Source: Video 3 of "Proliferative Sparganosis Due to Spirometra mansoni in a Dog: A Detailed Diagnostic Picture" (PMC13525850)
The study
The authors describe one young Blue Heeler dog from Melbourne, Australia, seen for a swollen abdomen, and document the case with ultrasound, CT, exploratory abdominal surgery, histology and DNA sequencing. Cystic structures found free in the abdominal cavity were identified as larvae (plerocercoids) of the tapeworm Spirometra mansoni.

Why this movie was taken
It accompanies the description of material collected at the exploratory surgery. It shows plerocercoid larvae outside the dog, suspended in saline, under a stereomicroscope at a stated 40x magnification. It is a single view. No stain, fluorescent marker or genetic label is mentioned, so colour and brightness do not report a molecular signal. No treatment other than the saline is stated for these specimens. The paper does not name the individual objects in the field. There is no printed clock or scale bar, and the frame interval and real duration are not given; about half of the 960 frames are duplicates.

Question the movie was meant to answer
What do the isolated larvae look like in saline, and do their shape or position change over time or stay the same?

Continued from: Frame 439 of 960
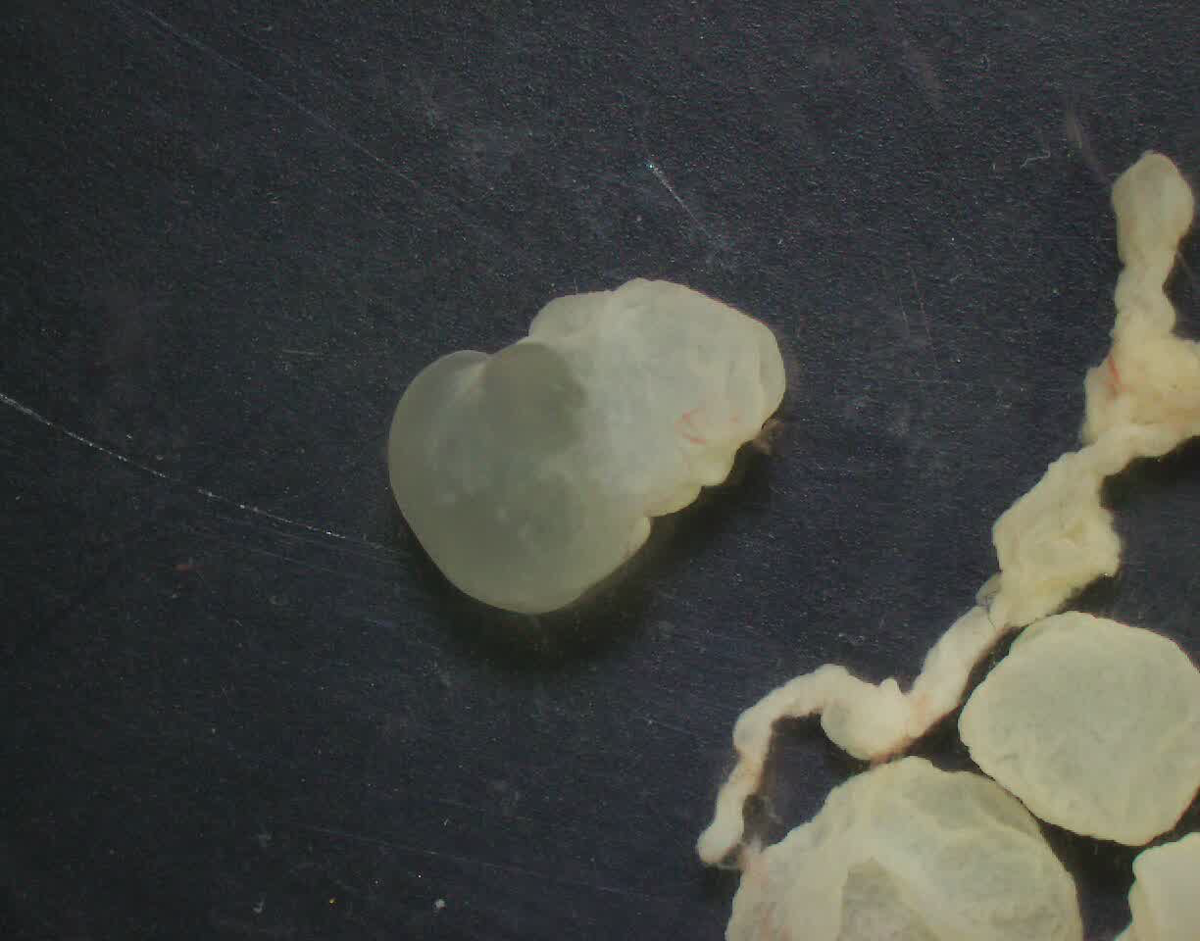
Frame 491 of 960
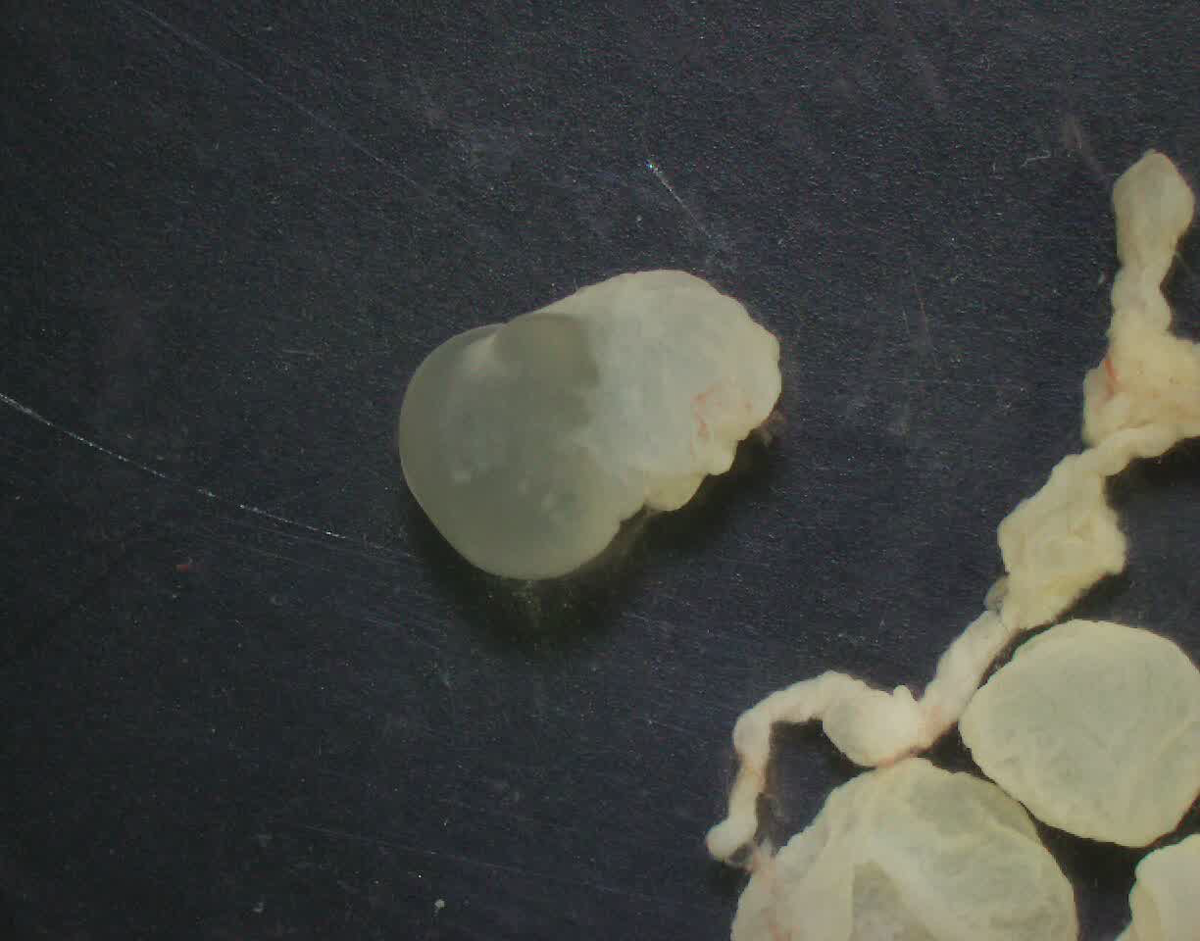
The sac is probably contracting the lobe's wall again, from its outer end, while the opposite cleft opens. The lobe's smooth, stretched margin first rounds off and shortens. It then gathers into small scallops around the tip, as circular and longitudinal fibres shortening a wall over trapped fluid could do. The shoulder beside the cleft shrinks to small knobs and then flattens, and the cleft becomes a shallow step, leaving a nearly straight flank. On the tuft side, the folds become more rounded and the notch against the main body deepens late in the interval.

The scallops develop gradually here, so at least this cycle of smoothing and bunching is not a product of missing footage. Opposite changes on the two flanks fit regional muscle activity, but the sac as a whole also keeps shrinking, with its visible area down 8% over the same gradual stretch. Regional contraction and net fluid loss may therefore be going on together.

The streaks and the pale flecks inside the main body also shift relative to the outline, so some rolling probably contributes, especially to the cleft's apparent opening. The ribbon and rounded neighbours move only slightly, with no clear contraction.

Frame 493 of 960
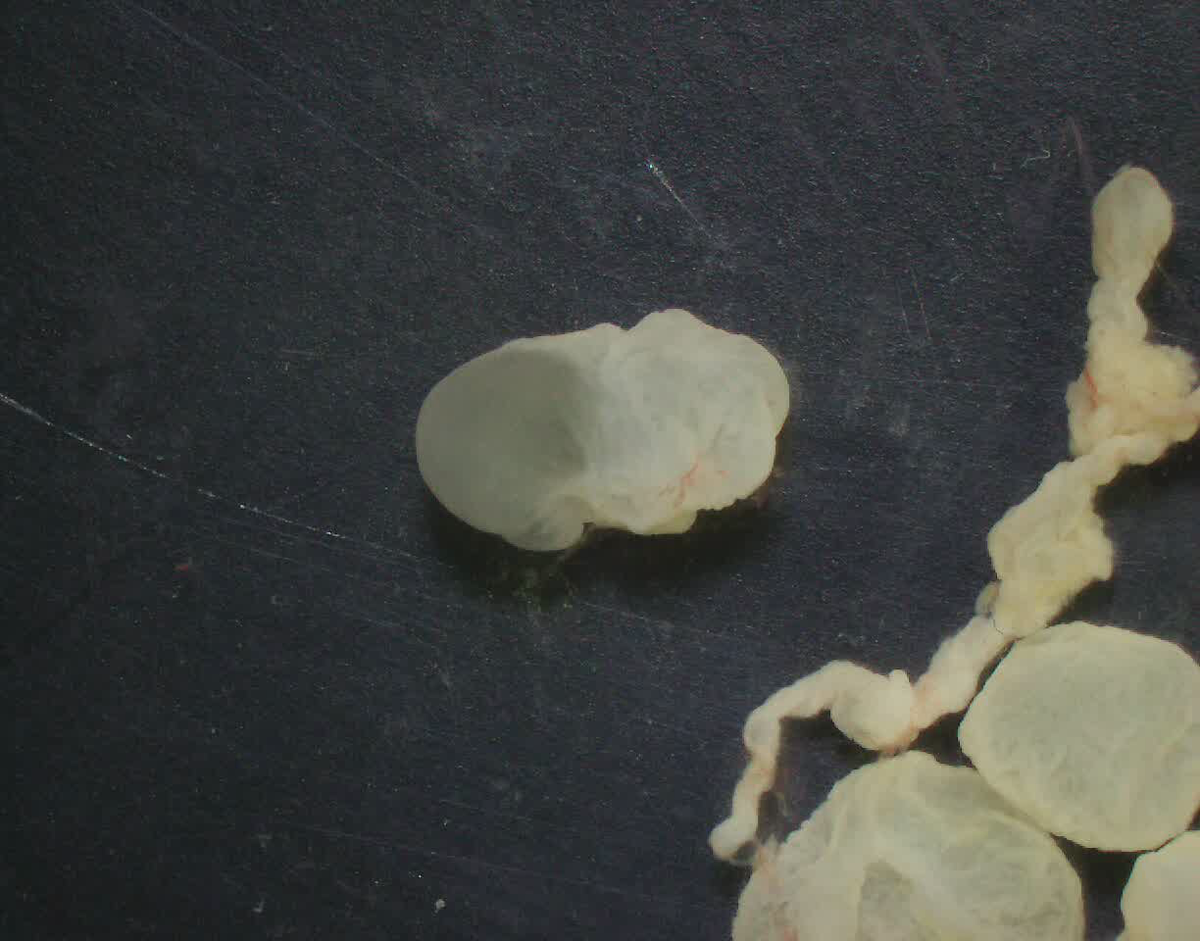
The sac has shrunk sharply, probably by contraction around its main body with net loss of fluid: its visible area falls by 17% in this one change. The main body is narrower, while the lobe's scalloped tip has smoothed into a rounded bulge, as if some squeezed fluid had stretched that wall again. A small notch now separates lobe from main body on the cleft side, and a clear knob has swollen beside the tuft-side notch, so folding is again concentrated at this junction.

The change comes in one step, so footage is probably missing and its speed cannot be read. The sac has also rolled: the streaks now lie more fully in view and the pale flecks in the main body have disappeared. A new viewing angle may therefore explain part of the smaller outline, but the earlier gradual decline makes some fluid loss more likely than before. The fluid could have been squeezed out by muscle or leaked from a damaged wall; its exit is not seen. The streaks look branched, which favours small host vessels in adherent tissue.

The ribbon's free upper end has swung while its lower end stays put, more likely saline movement than contraction.

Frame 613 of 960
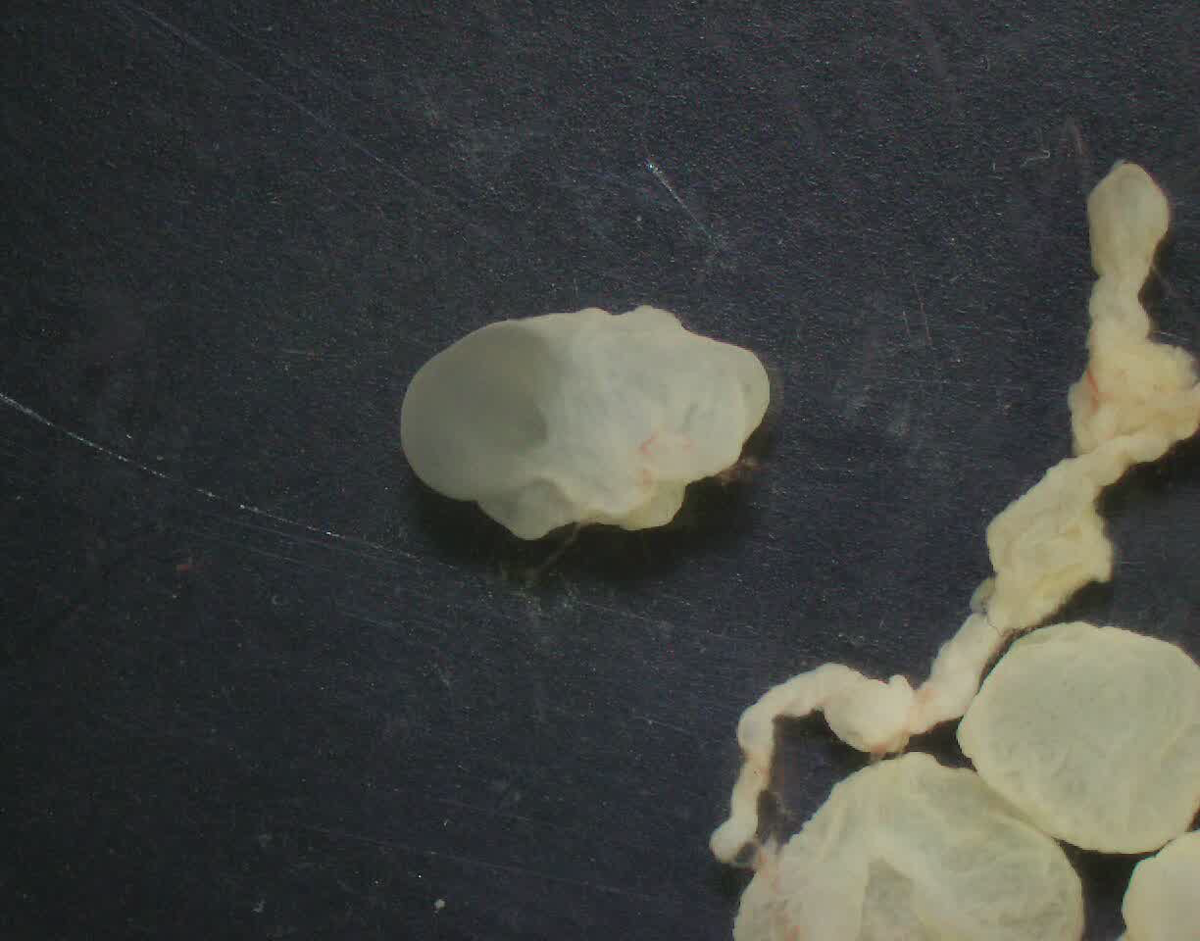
The sac is probably squeezing fluid into small pockets along its tuft-side flank while narrowing its lobe, and it is rolling as it does so. After little change at first, a groove forms across the lobe's opposite shoulder, then opens into a smooth slope as the lobe tapers. The clear knob beside the tuft-side notch grows steadily into a pointed bulge, and a second, thin-walled one emerges beneath the streaks. Local relaxation between contracted strips of wall would let fluid balloon out like this, and opaque wall again advances over the clear main body. The bulges grow while the sac's total visible area slips by about 6%, so they do not mean that the sac is taking fluid back in.

The streaks move inward from that flank as the bulges appear, so rolling must be exposing some previously hidden wall. The changing knob and the transient groove are harder to explain by rolling alone. Because this change is gradual, it supports slow, regional muscle activity better than the preceding jump did. The sac also shifts away from the ribbon, which barely moves, but this could be rolling or drift rather than crawling.

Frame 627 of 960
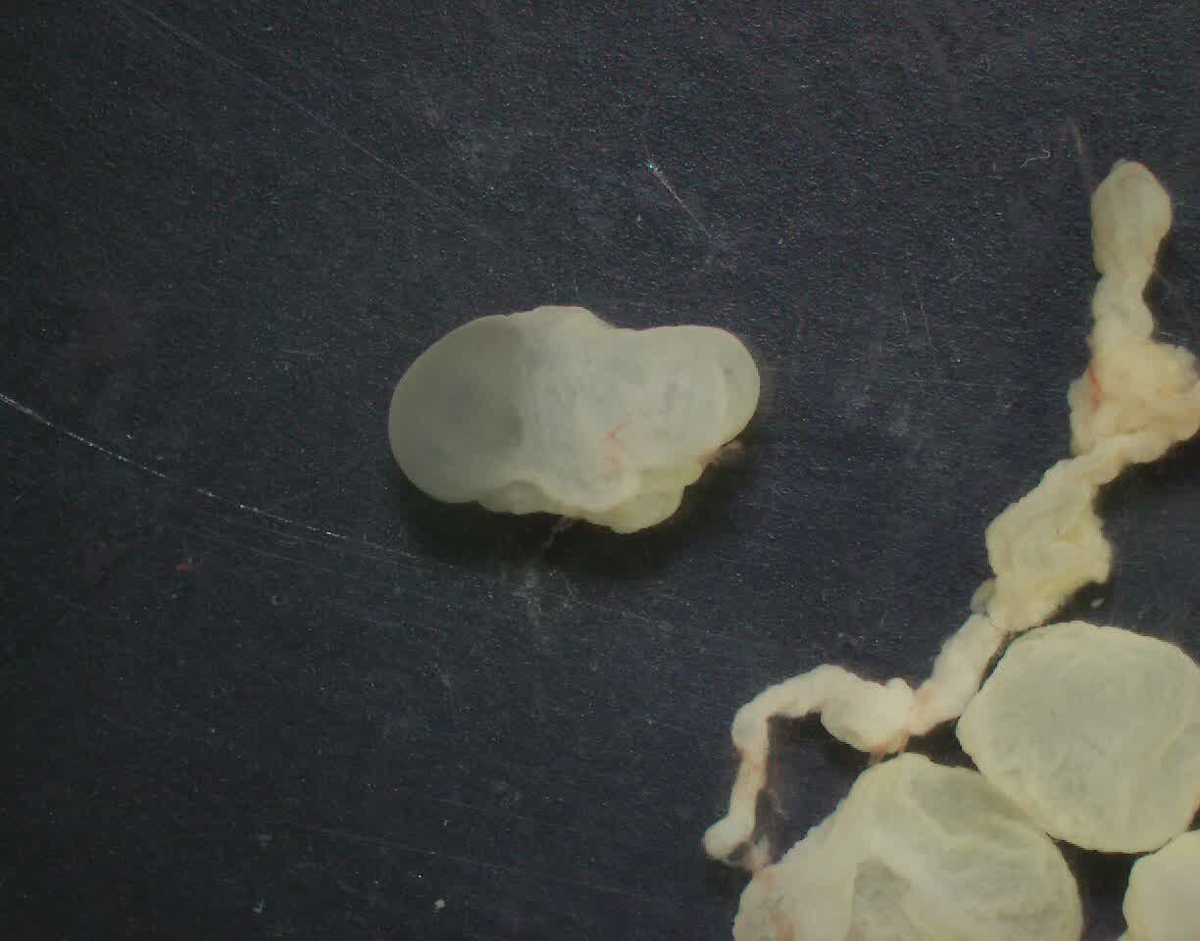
The sac has probably refilled its tapered lobe and moved the contraction to the junction with the main body. For most of the interval it holds almost still, then the lobe's end appears broad and rounded, and the small knobs on the cleft-side flank give way to a single smooth indentation. On the tuft side, the pointed clear bulge has flattened while the one beneath the streaks has grown. Contraction over one pocket could push fluid into its neighbour and the lobe, though no flow is visible.

The change comes in one step, so footage is probably missing and neither its speed nor its order can be read. The streaks have shifted toward the main body relative to the outline, so rolling or wall shortening also contributes. The flattened bulge could partly have turned from view, but the reshaped lobe is harder to explain that way.

The larger rounded neighbour's internal folds have also rearranged and its edge is more indented, so it may be contracting too, although tilting remains possible.

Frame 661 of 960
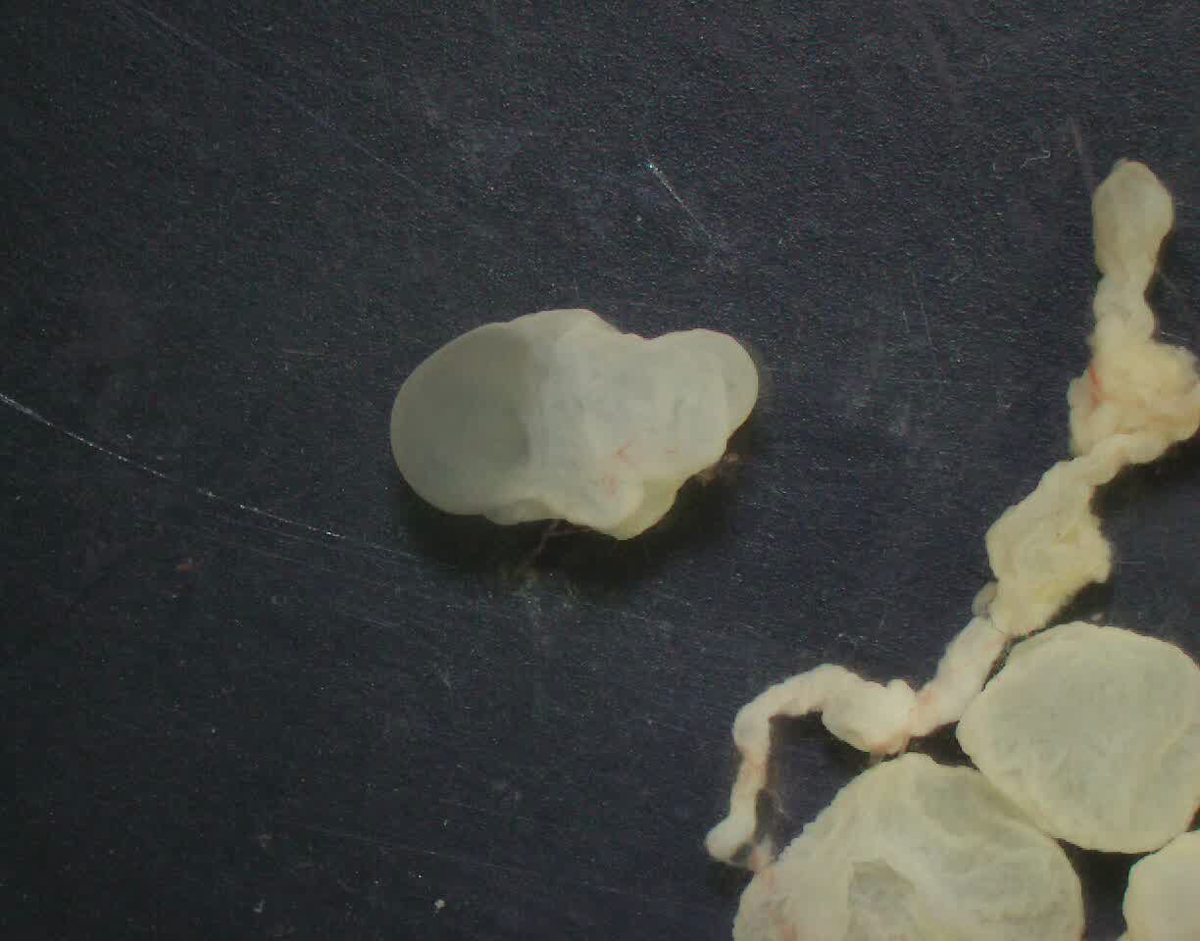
The sac is probably tightening the junction between lobe and main body a little further, a small continuation of the last contraction rather than a new cycle. The change builds slowly and steadily through the interval, with no pause or step. The lobe becomes slightly narrower, the cleft-side indentation sharpens beside a small knob of wall, and the broad clear bulge beneath the streaks narrows to a pointed pocket, as they would if a local band of muscle were shortening.

The streaks come to lie a little closer to the tuft-side edge, so the sac has rolled partly back. That could have hidden some of the clear bulge, and its shrinkage is therefore weak evidence that fluid was squeezed out. The main body keeps its length and stays clear and smoothly rounded, so it probably remains distended, and the sac's visible area hardly changes.

The larger neighbour's internal folds shift slightly, compatible with contraction or tilting, while the adjacent rounded body and the ribbon hold still. That makes a general saline current an unlikely cause of the sac's change.

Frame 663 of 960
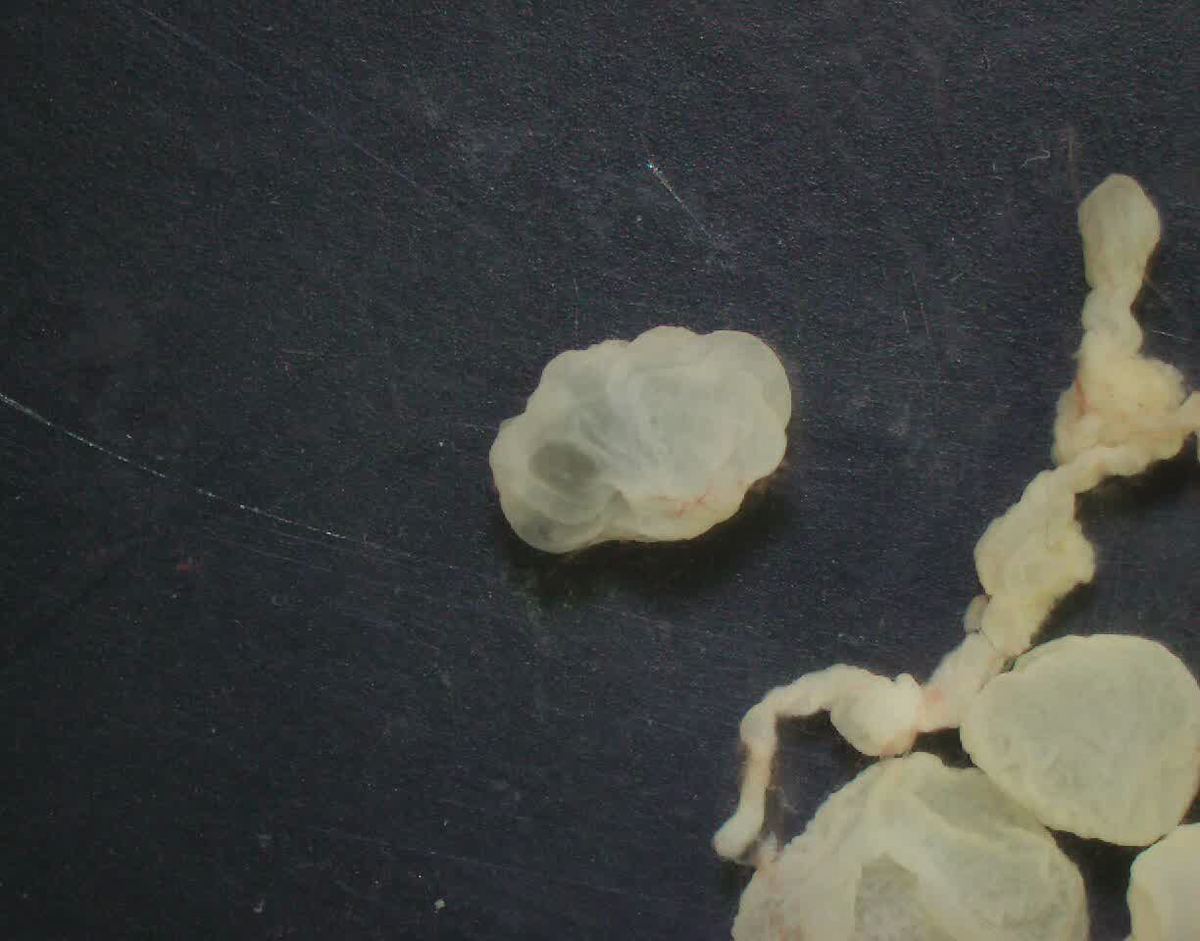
The sac has probably contracted the wall of its main body, the part that until now stayed clear and smoothly distended, and has lost fluid as it did so: its visible area falls by 15% in this one change. That end has shortened and buckled into rounded folds, leaving a small clear pocket among overlapping layers of wall. Scalloping now runs along most of the cleft-side margin, and the sac is shorter overall, as if longitudinal fibres had gathered the wall while the lobe kept a broad, rounded end. The main body may therefore be contractile too, rather than just a passive fluid reservoir, although a stretched wall would also fold and turn opaque if its fluid simply drained.

Pale strands now fan through the interior from near the streaks, possibly muscle or parenchyma drawn together, or infolded wall.

The change comes in one step, so footage is probably missing and its speed is unknown. The streaks have moved close to the tuft-side edge, so the sac has also rolled, and foreshortening may explain part of its smaller outline. Muscle squeezing fluid out and leakage through the wall cannot be told apart here. The sac now lies nearer the ribbon, so its earlier drift away has reversed. The ribbon's upper part shifts too, probably with the saline.

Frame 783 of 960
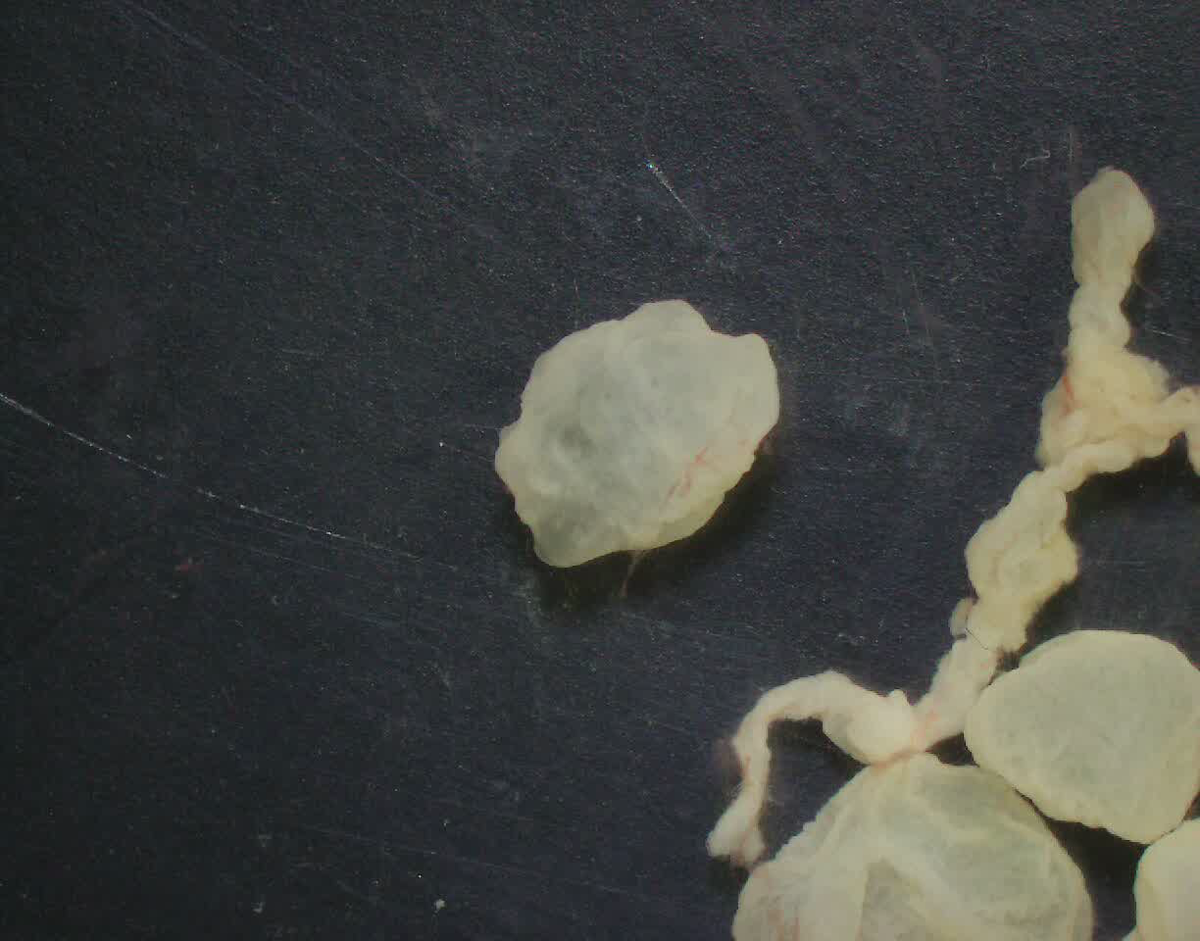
The sac is probably continuing to contract its main body, so that gathered wall nearly closes the last clear pocket there before it begins to reappear. The pocket shrinks gradually to a dark slit and almost vanishes beneath pale, opaque tissue, then shows again as a small dark spot near the end. The cleft-side scallops merge into broader angles and then a smoother slope. The body becomes shorter from end to end but wider across, with almost the same visible area, as expected if longitudinal fibres shorten a wall around fluid it still holds. No loss of fluid is therefore apparent here, although volume cannot be measured from one view and earlier leakage is not excluded.

The streaks move inward and a fine strand emerges from beneath the same flank, so slow rolling also contributes and could have carried the pocket out of sight and back. The strand is probably adherent host tissue.

The lobe stays smoothly rounded until late, then becomes angular and notched, probably a new local contraction. The ribbon's upper part swings shortly before this, not with it, and has largely settled when the lobe changes. Both movements are gradual, so neither missing footage nor the same surge of saline readily explains the new notch.

